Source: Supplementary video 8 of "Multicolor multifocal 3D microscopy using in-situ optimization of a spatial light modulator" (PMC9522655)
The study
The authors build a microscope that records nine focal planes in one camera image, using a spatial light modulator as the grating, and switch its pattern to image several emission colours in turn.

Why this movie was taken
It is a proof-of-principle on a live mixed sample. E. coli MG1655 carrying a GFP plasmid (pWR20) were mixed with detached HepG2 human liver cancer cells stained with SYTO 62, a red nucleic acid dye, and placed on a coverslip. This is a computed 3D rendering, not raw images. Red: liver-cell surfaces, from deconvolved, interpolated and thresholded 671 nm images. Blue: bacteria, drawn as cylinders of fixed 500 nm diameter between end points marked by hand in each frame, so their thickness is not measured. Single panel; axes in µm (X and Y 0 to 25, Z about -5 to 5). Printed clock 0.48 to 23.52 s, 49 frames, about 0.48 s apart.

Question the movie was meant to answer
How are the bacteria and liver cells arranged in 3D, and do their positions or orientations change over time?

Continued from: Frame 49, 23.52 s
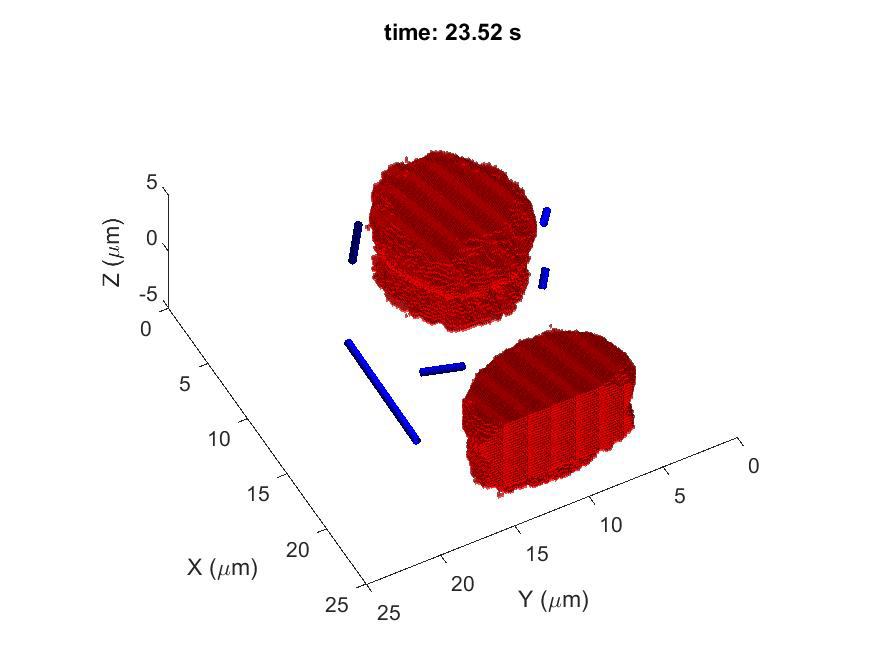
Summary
Detached HepG2 cells act as large, passively moving bodies among smaller *E. coli* that linger, turn or pass through. Bacterial movement combines Brownian motion, flow and probably flagellar swimming; surfaces can slow or hold cells. At 0.48 s, six bacteria lie around two liver cells. Beside the complete cell, a flank rod and a short neighbour persist, turning while staying close to it. In the gap, one rod keeps its place from about 2.9 to 10.6 s, undrawn only at 6.24 s, and probably stays at the second cell's edge afterward. A long bacterium occupies the gap from about 16 s and lies flat, about 9 µm long, at 23.52 s. Outer bacteria often come and go within one or two time points.

The liver cells are still until 7.2 s. The complete cell then slides about 3 µm by 10.6 s, returns most of the way by 19 s and slides out again, ending about 3.6 µm away. The second moves about 1–2 µm, first the opposite way, and ends near its start. Flow around loosely attached cells is likelier than crawling.

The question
The movie answers this largely. The bacteria sit around and between the liver cells, and positions and orientations do change. Rods range from nearly flat to nearly upright, and a few hold their places for many seconds while turning. The liver cells slide sideways past each other rather than approaching: their centres stay about 15 µm apart.

Some drawn gaps come from the rendering. Companion fluorescence of the same sample shows the flank pair and the gap rod still present when they are not drawn, and no real bacterium matching the 10 µm rod at 18.72 s. One viewing angle, thresholded outlines and hand-marked ends still prevent judging contact, adhesion or invasion.

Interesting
The short flank bacterium follows the complete liver cell out, back and out again over about 3 µm (correlation about 0.96), but not the second cell. The rod held in the gap does not follow. This points to local coupling: fimbrial adhesion, trapping or flow close to the cell. Confidence is high for the co-movement, low for the cause. A *fimH* mutant, mannose and tracer beads would test it.

The long gap bacterium tips from steep to flat within about 1 s at the end, so its changing length is mostly tilt. An elongated or still-joined dividing cell is likely; confidence is moderate. A membrane dye would distinguish them.

Between 7.2 and 10.6 s the liver cells slide in opposite directions, so uniform stage drift cannot explain everything. Local flow or weak adhesion is probable; confidence is high for the movement, low for the cause. Beads, fixed cells and bacteria-free controls would help.

